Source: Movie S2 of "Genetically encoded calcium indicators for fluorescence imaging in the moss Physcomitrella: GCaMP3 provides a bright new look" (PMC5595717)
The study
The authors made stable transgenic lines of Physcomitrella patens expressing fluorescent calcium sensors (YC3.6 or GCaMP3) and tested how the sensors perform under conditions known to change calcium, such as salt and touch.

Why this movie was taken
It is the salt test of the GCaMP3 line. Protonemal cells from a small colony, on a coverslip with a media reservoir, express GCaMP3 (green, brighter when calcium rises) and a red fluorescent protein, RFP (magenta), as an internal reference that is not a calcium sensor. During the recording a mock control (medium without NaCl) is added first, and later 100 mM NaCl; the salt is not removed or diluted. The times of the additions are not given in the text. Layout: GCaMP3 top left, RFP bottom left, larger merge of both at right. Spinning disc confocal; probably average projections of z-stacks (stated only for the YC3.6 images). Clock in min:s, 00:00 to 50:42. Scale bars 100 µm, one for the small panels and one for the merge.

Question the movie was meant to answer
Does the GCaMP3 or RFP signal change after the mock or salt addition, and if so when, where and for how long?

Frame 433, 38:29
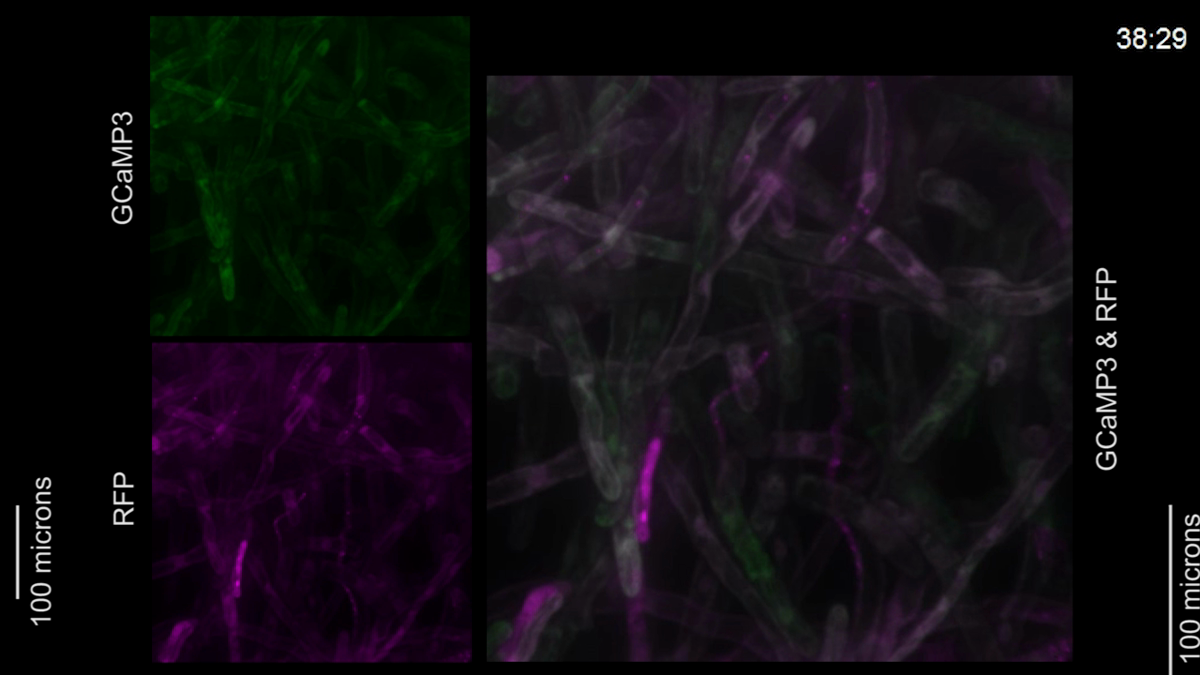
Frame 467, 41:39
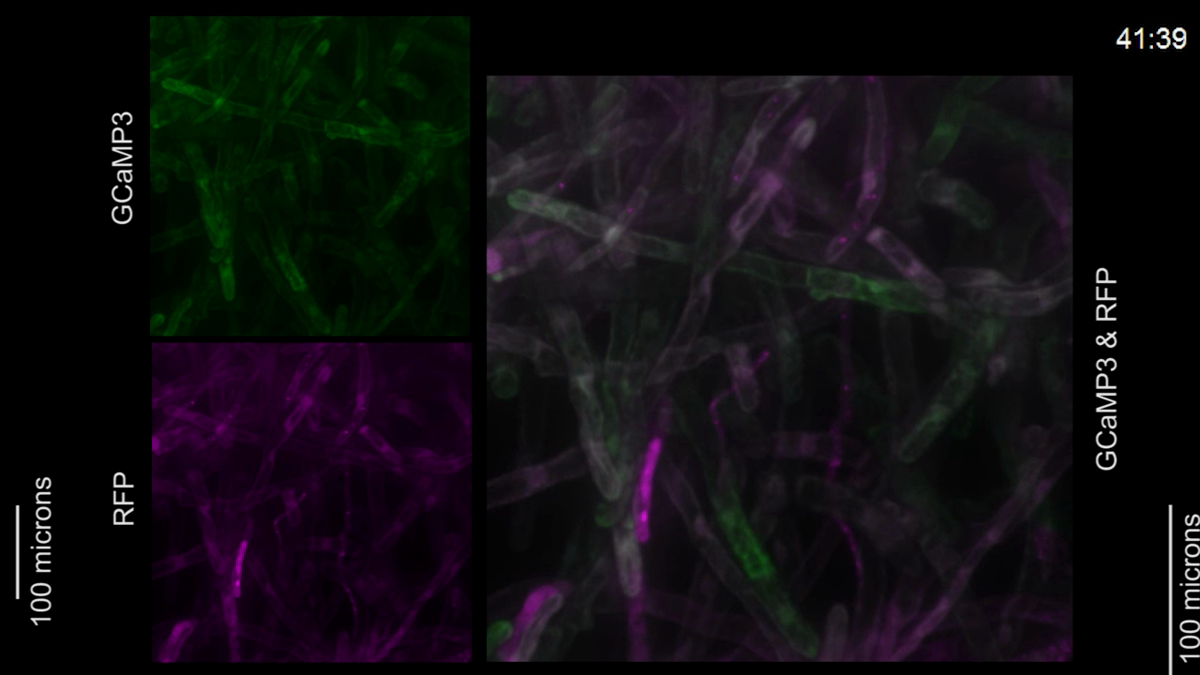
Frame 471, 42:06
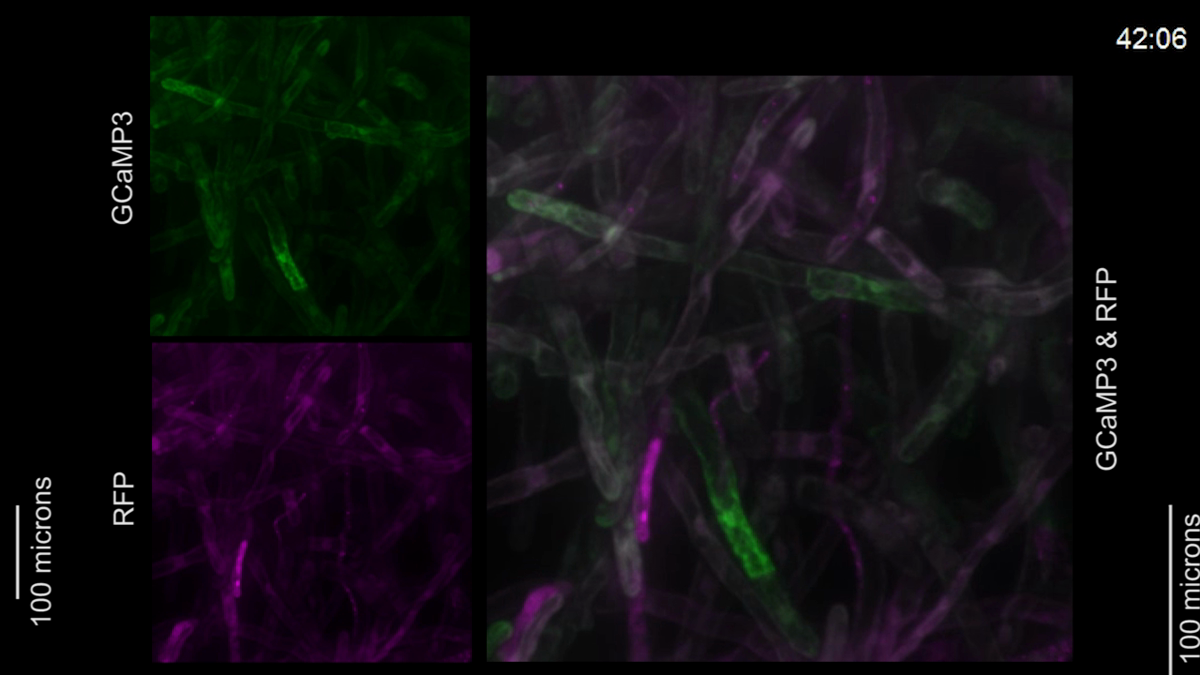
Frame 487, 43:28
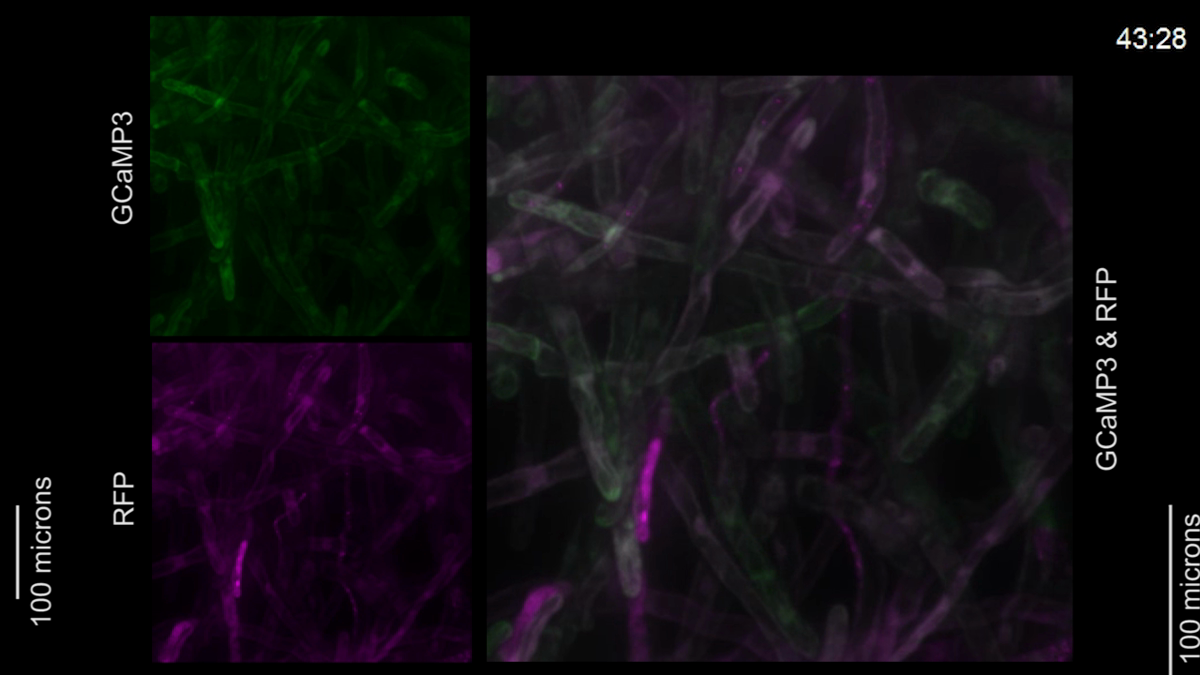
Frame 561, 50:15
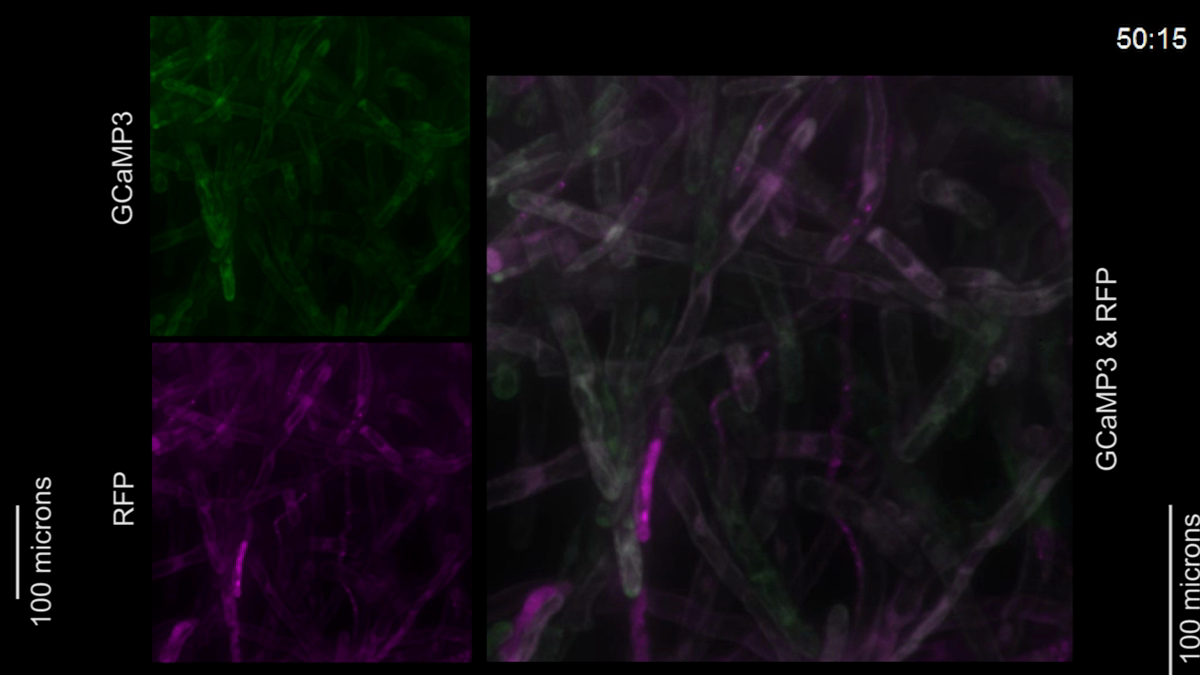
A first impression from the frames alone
The 41 to 43 min cluster may replay the order of the salt response without a new addition. Seen: about 23 min after the salt response, with no addition labelled, cells fire in the order horizontal-filament band and segment (40:45), its left tip (41:12), lower-centre cell (41:39 to 42:06), then the upper-right short cell and crossing filament (42:06 to 43:28). In salt these places lit in a similar order: band 18:06, left tip 18:34, lower-centre cell and upper-right short cell by 19:01, right part of the crossing filament by 20:49. Inference: cells may have a fixed excitability rank, or an unlabelled weak stimulus or slow signal may recruit them in that rank. The notes treat the cluster as possible chance and never compare the two orders. Only a few cells are involved and they were picked after the fact, so chance is a real rival.

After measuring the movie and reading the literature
Late moss calcium flashes: replay of salt order unproven
In one movie, about 23 minutes after salt, some seven to nine moss cells or filament stretches flashed with calcium within about two minutes and without a recorded trigger, but whether they repeated the order of the salt response cannot be told from one picture every 27 seconds.

The tests that could prove a replay cannot be run here: there is no second salt pulse, no long unstimulated recording, and pictures come only every 27 s. One test that could be run, whether the burst recruits the earliest salt responders, came out against it (27 vs 114 patches, equal medians, p 0.68).

Seen: in one movie, about 23 minutes after salt, roughly seven to nine moss cells or filament stretches brighten in GCaMP3 between 41.3 and 43.5 min while RFP stays level and the field does not move. The burst covers up to 5.1% of the field, the largest after the salt response ended. By number of events it is within chance (scan p 0.28-0.57); by area it exceeds most shuffles (p 0.009-0.057). Its events are large rather than many.

The stated orders need correction. The second horizontal cell is earliest, peaking at 39.8 min; an upper-right filament cell opens the main burst; the salt 'band' at 18:06 is a cross-wall line; the crossing filament had already risen by 18.9 min in salt, not 20:49.

The salt order is poorly resolved: 11 of 13 places reach half-maximum in the same sampling interval, and ranks at 20% and 50% of peak agree only at rho 0.41. With all 13 places, salt and burst order match weakly (rho 0.18-0.31, p 0.15-0.28). Automatic footprints run from -0.56 to 1.0 depending on thresholds; unrelated periods give -0.83 to 0.75. Against my reading, seven clean cells, chosen after seeing the traces, give 0.96 at half-maximum, though 0.43 at 20%, and footprints at thresholds 10, 11 and 14 lean the same way, while 6, 8 and 12 do not.

Order along filaments is suggested but not shown: the crossing filament and lower-centre cell brighten from one end to the other, and one horizontal filament peaks in series, yet its middle cell barely rises and its tip lags by three minutes.

Cause is untested. Published moss work already has slow cell-to-cell waves and proposes low-threshold cells, and spontaneous waves whose starting site varies even within a cell. The source paper shows the burst only as an unremarked bump near 43 min in Fig. 1d. The YC3.6 movie shows no stable order across doses, but with few tiles.

Verdict: burst confirmed, replay unproven, most likely ordinary spontaneous transients.

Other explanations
1. Lasting per-cell latency or excitability rank read out by a hidden signal: about 10%. For: clean-cell and threshold 10, 11, 14 correlations. Against: participants not early salt responders; 13-place test not significant; salt ranks at 20% and 50% agree at only 0.41 (13 places) or 0.64 (7); the earliest burst cell (2nd horizontal) is not early in salt.
2. Relay along filaments, order set by anatomy: about 35% as a contributor to the best explanation, not exclusive. For: crossing filament brightens left to right and lower-centre cell from its lower end upward; horizontal cells peak at 39.8, 41.7, 42.1 and tip at 43.0 min. Against: n is 1 filament in series; its middle cell rises only 3.5 levels; the tip adjoins the 2nd cell yet peaks 3.2 min later; connectivity not traced in 3D and speed not measured.
3. Unlabelled disturbance or addition: about 7%. Against: no RFP displacement at 41-44 min, against 1.2-1.7 px steps at 4:04-5:26 and at salt. A chemical change without movement is not excluded.
4. Spatial gradient or spill from surroundings: under 5%. Half-maximum correlation after removing x,y is 0.72 at threshold 10 (-0.54 and -0.08 at 5 and 7); surrounding rings give rho -0.18 (7 cells).
5. Focus, codec or brightness artefact for the burst itself: under 2%.

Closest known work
Nearest: PMC10434737 (opened by passages; moss GCaMP3, hydrogen peroxide). Same: cell-to-cell calcium waves of about 5 µm/s in protonema, sometimes starting away from the stimulus; proposes that an electrical signal starts calcium waves only in cells with a lower threshold, close to the first reader's mechanism. Differs: external peroxide, no untriggered burst, no order test seen.
PMC12944216 (opened by passages; moss GCaMP6f, chitin, 1 frame/s). Same: spontaneous transients of about 60 s, propagating or synchronous, threshold-like firing, repeated pulses. It states that initiation site and direction are not static even within a cell and that adjacent regions did not oscillate in synchrony. Differs: chitin; no spontaneous-versus-stimulus rank comparison in the passages read.
PMC5595717 (source, opened): plots the bump only. PMC12030502 (not opened; abstract): aequorin stress responses in moss.
What is left as new: only the untested possibility that an untriggered burst reuses the latency order of a salt response. The burst itself is a further case of known spontaneous activity.

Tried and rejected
- Pixelwise onset correlation rho 0.28 over 10,251 pixels: pixels are not independent.
- Patch shuffle for cluster size, p<0.001: inflated, the 160 patches split single cells.
- Patches merged by correlation: post-salt p 0.15, 0.40, 0.08 at r>0.5, 0.6, 0.7: circular and chain-merging.
- Pre-salt clusters at 0:00 (scan p 0.0000-0.02): baseline one-sided at the start, not used.
- RFP sharpness jump as refocus: periodic keyframes.
- Split-half pixels (salt rho 0.88-0.95): shows low camera noise only, does not cure the 27-s sampling.
- Rise time as confound: salt rise vs burst onset rho 0.28, p 0.46; no support.
- YC3.6 tiles: too few for a firm negative.
- My earlier 'onset 38.9 min' for the 2nd horizontal cell is censored by the window start and is now given as a bound.

